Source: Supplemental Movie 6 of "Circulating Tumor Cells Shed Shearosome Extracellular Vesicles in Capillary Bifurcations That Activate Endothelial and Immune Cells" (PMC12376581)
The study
The authors build microfluidic models of human capillary bifurcations, drive tumour cells and other cells through them with physiological pressures (10–30 cm H2O for constricted devices), and film how the cells behave in different channel geometries.

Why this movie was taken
It belongs to the part of the study that measures cell volume and time spent in the device during transit. It films MDA-MB 231 human breast cancer cells in bifurcation variant ENA (equal daughter channels, narrow, asymmetric). Constricted channels are 7 µm high. Cytoplasm is labelled with CMFDA cell tracker (green); no nuclear stain is listed for this movie. Channel walls appear as faint dark outlines. Single panel, 13 frames. No drug treatment is mentioned. No clock or scale bar is visible in the frames seen; frame interval, scale and the exact pressure used are not given.

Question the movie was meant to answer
What happens to a tumour cell's position, shape and integrity as it meets and moves through a capillary-sized bifurcation?

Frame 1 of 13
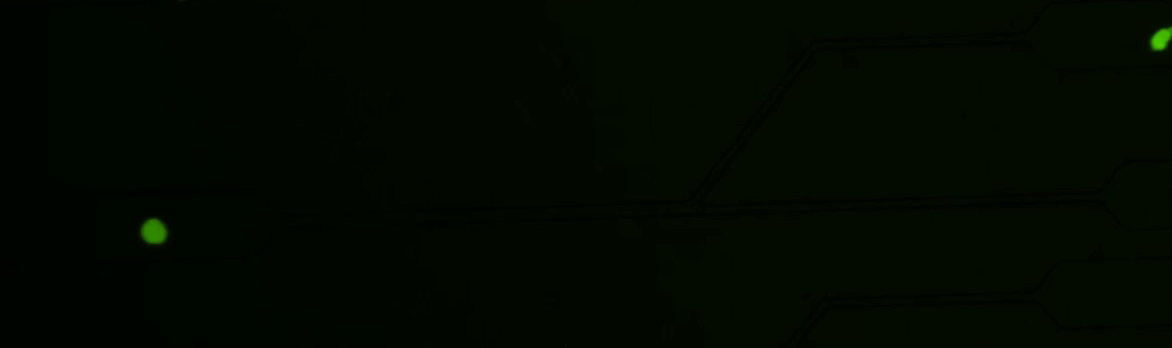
A suspended MDA-MB-231 breast cancer cell sits upstream of an artificial capillary fork, still rounded and apparently unconfined by the side walls. The rounded shape is what cortical actomyosin tension gives a detached cell. Its CMFDA signal is even and sharply bounded, which indicates an intact cell: esterases activate the dye and it couples to intracellular thiols, so it marks cytoplasm and would leave or divide with it if the cell leaked or fragmented. The nucleus is unstained, so its deformation can only be inferred.

Ahead, a narrow parent channel splits into one daughter that runs nearly straight on and one that leaves at an angle, each opening into a wider chamber. The cell is visibly wider than these channels, so pressure must squeeze it in against the resistance of its cortex, cytoplasm and probably above all its nucleus, which in other constriction studies is often the stiffest part. At the fork, the cell may enter one daughter or straddle both, and the movie tests whether it then slips to one side, stalls or is torn.

A second labelled cell, brighter and bent or elongated, lies in the chamber beyond the angled daughter. It may have already crossed, but its passage was not filmed here.

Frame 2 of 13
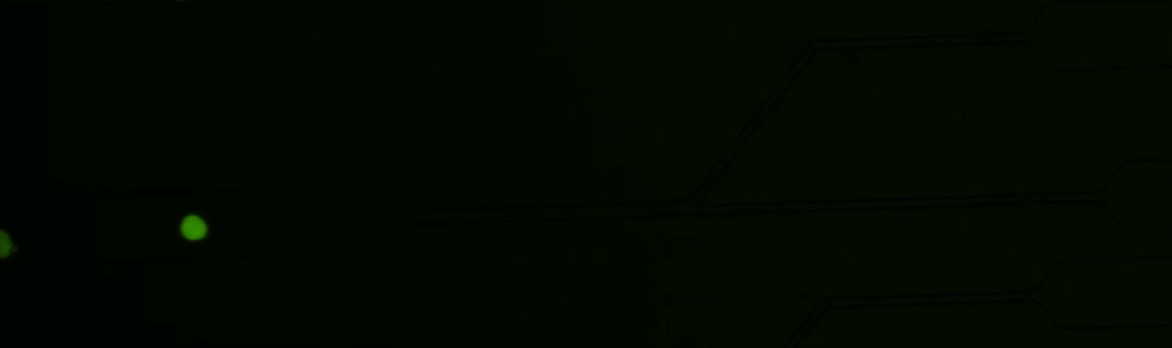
Flow is carrying the tumour cell toward the mouth of the narrow parent channel, and it has advanced about one and a half of its own diameters. Its outline stays nearly circular and its CMFDA signal even, so the cortex is not yet visibly strained by side walls and the cytoplasm remains contained. Crawling would probably need a spread or polarised front and adhesion, and neither is evident, so passive transport is the better reading. A round outline seen from above does not exclude flattening between floor and ceiling, if the 7 µm height extends this far upstream.

The cell in the chamber beyond the angled daughter has left the view, which suggests it was carried onward rather than firmly attached; its fate is unknown. Another labelled cell is now arriving behind the first. If the leader plugs the constriction, flow through this branch should fall and the follower may slow too, but no blockage is visible yet.

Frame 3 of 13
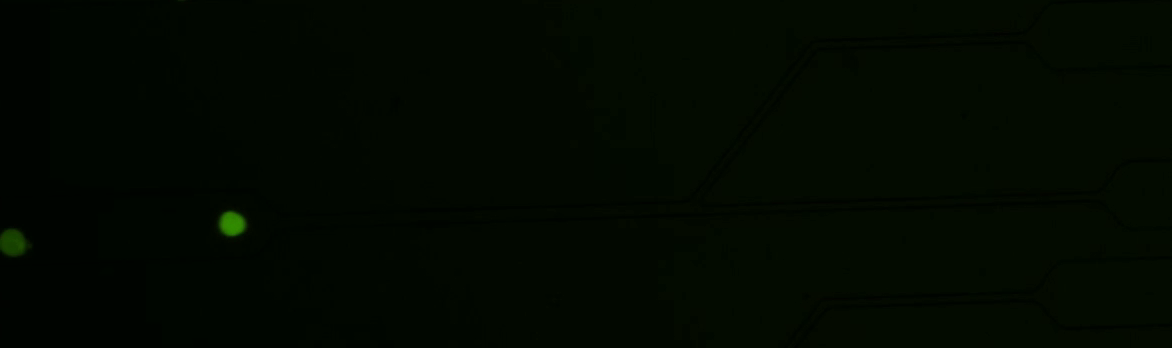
The flow keeps carrying the leading tumour cell toward the constriction without yet straining it. It advances about another one and a half diameters, much as before, and drifts slightly toward the axis of the narrow parent channel, as expected if streamlines are converging on the mouth ahead. Its nearly circular outline and even CMFDA signal show no leading tongue of cytoplasm and no leakage, so the cortex has not begun to yield to the side walls. The steady pace also argues that no plug is forming.

The follower, now almost fully in view, moves only about 0.4 times as far. Since the leader is still unimpeded, blockage is a poor explanation. The inlet is no wider where the follower lies, but it travels farther off the axis, within half a diameter of one side wall, so slower flow or drag near that wall is the likelier reason. A small bump projects from its downstream side in both frames: perhaps a bleb, where membrane bulges from the actin cortex, or attached debris.

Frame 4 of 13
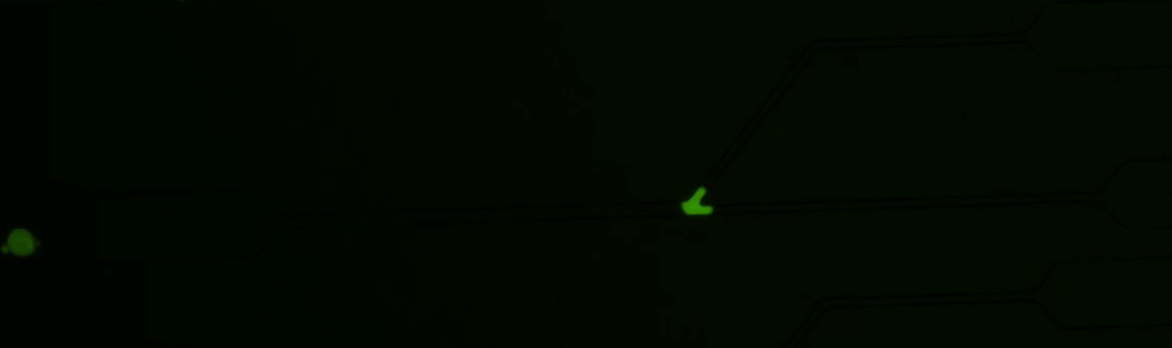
The leading tumour cell has been squeezed through the whole parent channel and now straddles the fork, with one arm of cytoplasm in each daughter and its rear at the junction. It covered roughly seventeen of its rounded diameters between frames, far more than before. Flow probably accelerated it in the narrower channel, although the unseen entry and unknown interval prevent a speed estimate.

The two short arms are similar in length, suggesting that similar pressures are drawing cortex and cytoplasm into both equal-width daughters while the wall between them blocks the cell body. The nucleus may sit in the body behind the split, but it is unstained. CMFDA remains continuous across both arms with no separate fragment, so the cell is forked but not visibly torn.

The follower advances only about a third of a diameter, down from just over half in the previous step. A partial plug by the leader fits this drop, though wall drag may contribute. It now shows small bumps on both sides, consistent with blebs or debris; the upstream one was previously out of view.

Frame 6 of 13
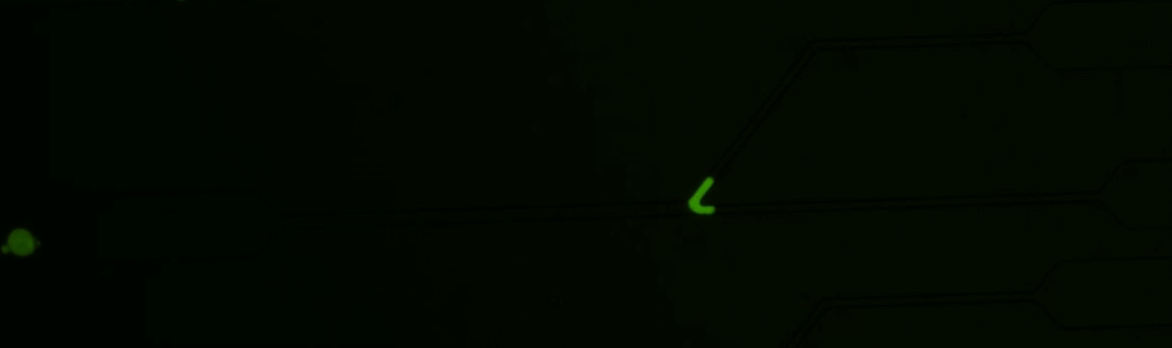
The tumour cell is draining its rear body into its two arms and starting to favour the angled daughter. The bulky rear seen at the junction in frame 4 has mostly emptied, leaving a V of nearly even width draped over the dividing wall. Most of this happens in the first step, then the cell creeps. The angled arm keeps lengthening, while the tip of the straight arm barely advances, so nearly all the displaced cytoplasm goes one way.

With equal daughter widths, a small difference in pressure drop or in the initial split of the cell could tip the balance; the nucleus may also matter, and it has probably been squeezed into an arm or the bend. The slowing suggests the cortex and cell contents now resist the driving pressure. CMFDA stays continuous around the bend, so the cell remains one piece.

The follower has now stopped, which fits the leader plugging this branch, although wall adhesion remains possible.

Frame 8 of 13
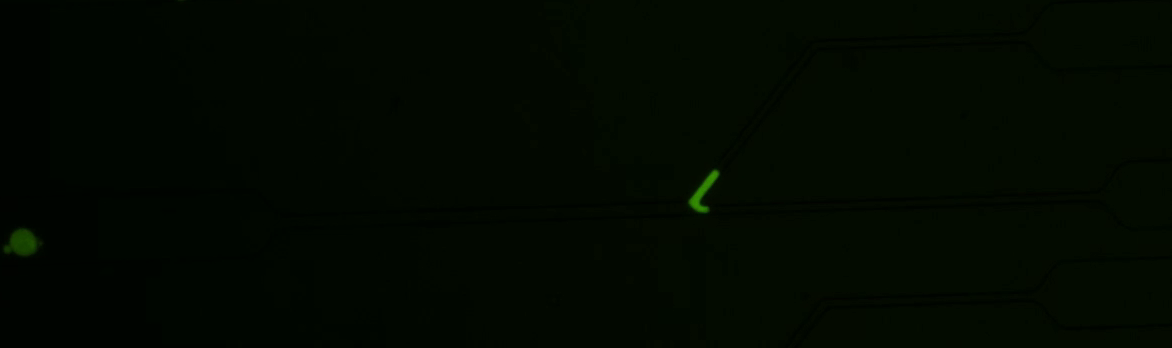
The tumour cell is now resolving its split by pulling out of the straight daughter. The tip of the straight arm draws back toward the fork, faster in the second step, while the angled arm lengthens steadily and the bend thins at the dividing wall. The angled arm is therefore probably fed by both the retracting arm and the last of the rear body.

Losing ground against the driving pressure suggests that the cell behaves as one connected body. Pressure pulls the longer arm onward, and the continuous cortex and cytoplasm drag the shorter one round the divider, perhaps helped by cortical tension. Fluid may leak past the retreating tip or flow back slightly. Whether the nucleus already lies in the angled arm cannot be seen. CMFDA shows no break or fragment at the bend, so rerouting looks likelier than tearing.

The follower, motionless over the previous steps, edges forward again by less than a tenth of its diameter, which fits a slowly yielding plug better than firm adhesion.

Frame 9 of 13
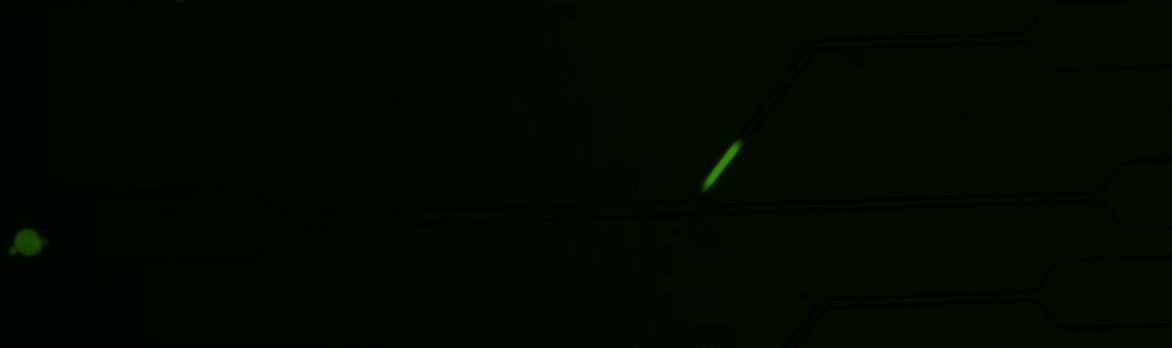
The tumour cell has freed itself from the divider and entered the angled daughter whole. Its short arm has come out of the straight daughter, and the V is now a straight rod that has cleared the junction. The rod is about as long as the two former arms combined, and no CMFDA is left at the fork or in the straight daughter. This supports rerouting of one connected cell without visible tearing, although it cannot exclude small membrane damage.

The leading end advances much farther than in the preceding steps, so the bend around the divider was probably the main brake. Once the opposing arm let go, pressure only had to overcome wall drag. The softened ends of the rod may be motion blur, which would fit this faster slide. The nucleus must have come along if the cell is intact, but it remains unseen.

The follower moves about a sixth of its diameter, more than before, as expected if the reopened straight daughter restores flow through this branch.

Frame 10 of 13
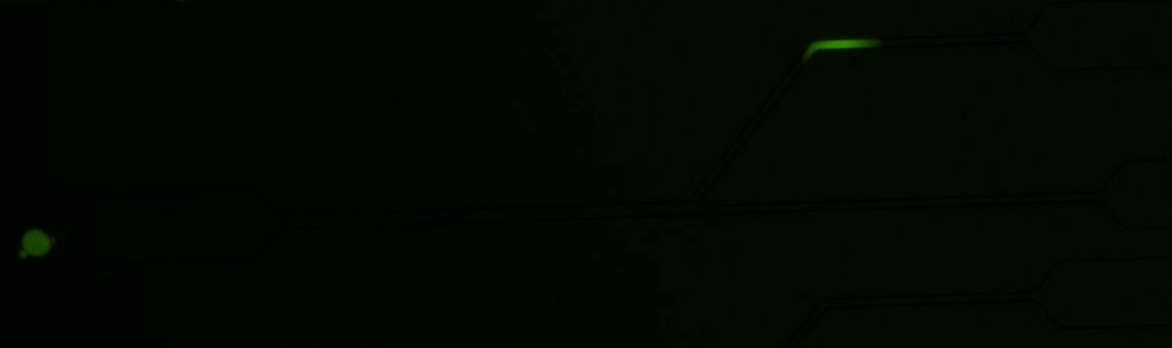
The tumour cell is now sliding freely through the angled daughter and following its corner as one pliable rod. It travels nearly three of its own lengths in this step, its fastest advance since leaving the fork, and most of its body is already past the turn with a short tail still rounding it. A single corner evidently costs it little: cortex and cytoplasm bend without opposing arms pulling against each other. This strengthens the idea that straddling the divider, more than confinement alone, caused the long delay.

The rod appears about a third longer, but its faded ends suggest motion blur, so I would not infer real stretching or a volume change. CMFDA shows no separate fragment behind the cell, arguing against visible tearing; the nucleus could be anywhere along the rod.

The follower advances roughly a third of its diameter, about twice the last step, which further supports flow recovering through this branch after the plug cleared.

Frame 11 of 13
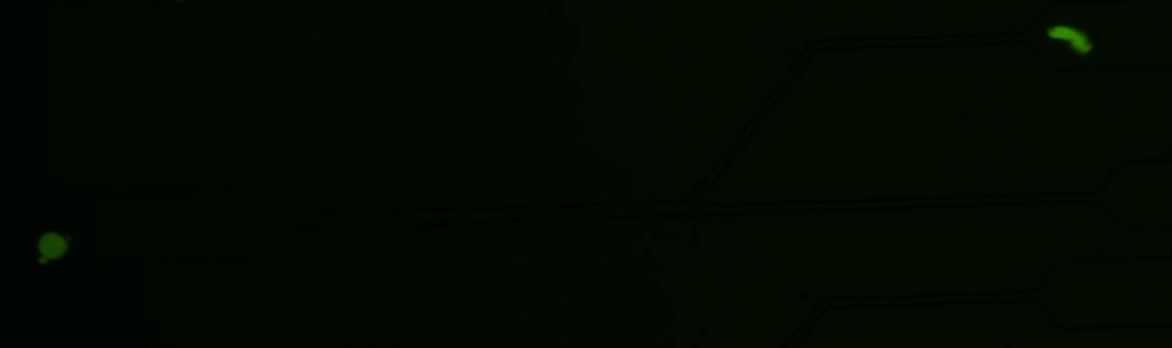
The tumour cell has left the angled daughter in one piece and reached the wide chamber, but it has not sprung back to a sphere. It is shorter and broader than the rod at the corner, so it has begun to recover some width (motion blur exaggerated the earlier length). The remaining elongation is what a viscoelastic body would show: cortical tension pulls it toward round, while a rearranged actin network and perhaps a deformed nucleus relax more slowly. Its curve may come from the front slowing as flow spreads out while the rear still pushes, or from a bend kept from the channel.

CMFDA remains bright and continuous, with no fragment left behind, and its total is within about 2% of that before the constriction, so the cell shows no gross tearing or leakage. Its bent shape resembles the cell seen in this chamber in frame 1, strengthening the guess that that cell had also crossed.

The follower advances about 0.6 of its diameter, again more than before, consistent with flow recovering in this branch. It has drifted toward the nearer side wall and turned by some 15–20 degrees, bringing the larger of its two bumps to that wall.

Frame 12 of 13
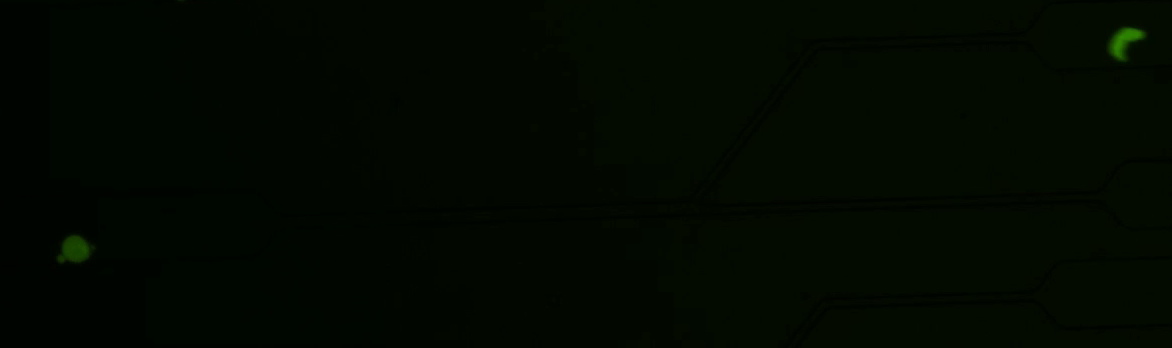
The tumour cell is now being carried through the wide chamber, still strongly bent. It travels a little more than its own length and turns by roughly a quarter turn, as a body tumbling in sheared or spreading flow would. The bend turns with it and tightens into a crescent, even though no channel wall now holds it. That weakens my idea that the rear pushing on a slowed front keeps it curved, although such a push could have started the fold. More likely, the deformed cortex, and perhaps the nucleus, relax slowly while flow adds some bending. Rounding is not evident over this step, as the body has not widened further. CMFDA remains continuous with no fragment, so the cell is still grossly intact.

The follower advances about 0.85 of its diameter, faster again and now farther than in the step before the fork was plugged, which supports recovered flow. It still lies in the straight-walled inlet, with its edge close to one side wall. Its two bumps rotate together, so they appear attached to its surface, but in the opposite sense to the preceding steps; the larger bump had reached the wall, and contact there may have reversed the turn. The cell is turning rather than firmly adhering.

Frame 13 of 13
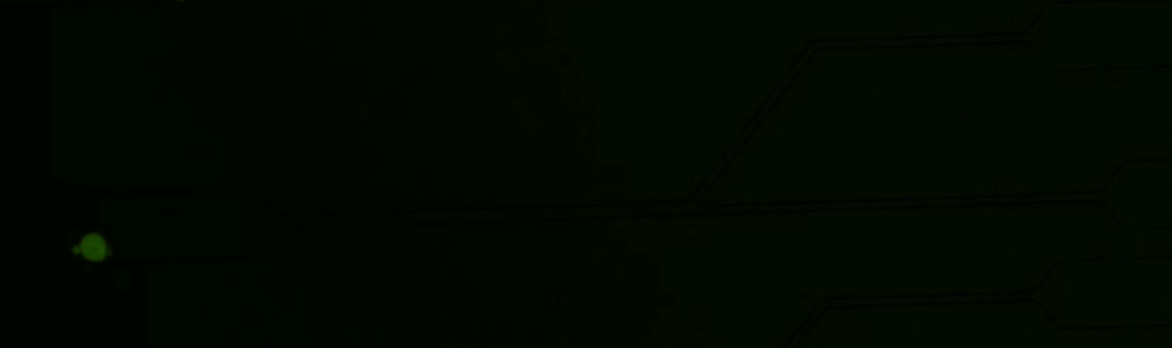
The tumour cell has been carried out of view down the wide chamber, so it did not attach in the part we can see. Its transit ends with no detectable CMFDA in the chamber, the angled daughter or at the fork, which argues against a shed cytoplasmic fragment left behind; a piece as large as either of the follower's bumps would stand out, but smaller or dimmer ones, or one swept out between frames, could be missed. It was still a crescent when last seen, so the movie does not show whether it rounds up again, and nuclear damage, small membrane leaks and later survival remain untested.

The follower moves about 0.7 of its diameter, roughly a fifth less than in the last step, so its speed-up has ended. Flow through this branch has probably recovered since the plug cleared, and drag from the nearby side wall may account for the slight slowing. Its two bumps turn by another quarter of a right angle or more, in the same direction as in the last step. That is the sense expected of a cell rolling along the nearer wall, although it turned the other way in the steps before. It remains round and has not yet met the constriction.

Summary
Pressure drives a passive, deformable tumour cell through a fork, while its cortex, cytoplasm and probably its nucleus resist. Times are frame numbers because the interval is unknown. In frames 1–3 the MDA-MB-231 cell drifts, still rounded, toward the parent channel; its squeeze through that channel falls between frames. By frame 4 it straddles the divider with one short arm in each daughter. In frames 4–6 its rear body drains mainly into the angled arm, and by frame 8 the straight arm is retracting. In frame 9 the whole cell lies in the angled daughter as a rod. Freed from the opposing arm, it speeds up, rounds the corner (frame 10), enters the wide chamber still elongated (frame 11), tumbles as a crescent (frame 12) and leaves view by frame 13. The follower slows and stops while the leader sits at the fork (frames 4–6), speeds up after it clears until frame 12, then slows a little close to a side wall, which fits temporary plugging of this branch.

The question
Partly answered. For position and shape, the movie is clear for this one cell: it straddles the fork (frame 4), shifts its contents toward the angled daughter (frames 4–8), withdraws the other arm and passes through whole (frames 9–11). It goes from rounded to forked, to rod, to crescent, without visibly rounding up before it leaves (frames 11–12). For integrity, continuous CMFDA, no detectable fragment left behind (frames 9–13) and a total signal in the chamber within about 2% of that before entry argue against gross tearing or leakage. In the study's shedding movies, by contrast, an arm narrows to a neck and a labelled piece separates; neither happens here, and the movie's caption calls this cell non-shedding. Small membrane leaks, nuclear damage and survival are untested. Volume cannot be judged from a flat projection with motion blur, and the unknown interval leaves transit time unmeasured.

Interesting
1. The straight arm retracts against the driving pressure. The cell probably acts as one connected body, with the longer arm towing the shorter, perhaps aided by actomyosin tension. Confidence: high for retraction, moderate for cause. Test: blebbistatin or latrunculin, with flow-tracer beads in both daughters.

2. The angled daughter wins although both daughters look similar in length and are equal in width. The cell already in that chamber at frame 1 may have taken the same route. Small resistance differences, nucleus position or chance could decide. In similar devices, tumour-cell clusters showed no significant path preference with daughter symmetry, so resistance and pressure probably govern the choice (PMC13197843). In the study's nuclear-stained shedding cell, the nucleus sat in the bend and then moved into the winning daughter. Confidence: low, with one choice filmed. Test: score many cells with a nuclear stain and measure flow in each daughter without cells.

3. The crescent persists after confinement ends, suggesting slow viscoelastic recovery of the cortex or nucleus, although flow may also bend the cell. Confidence: moderate for persistence, low for cause. Test: stop flow at the exit and time rounding with actin and nuclear labels, with and without lamin A/C knockdown.

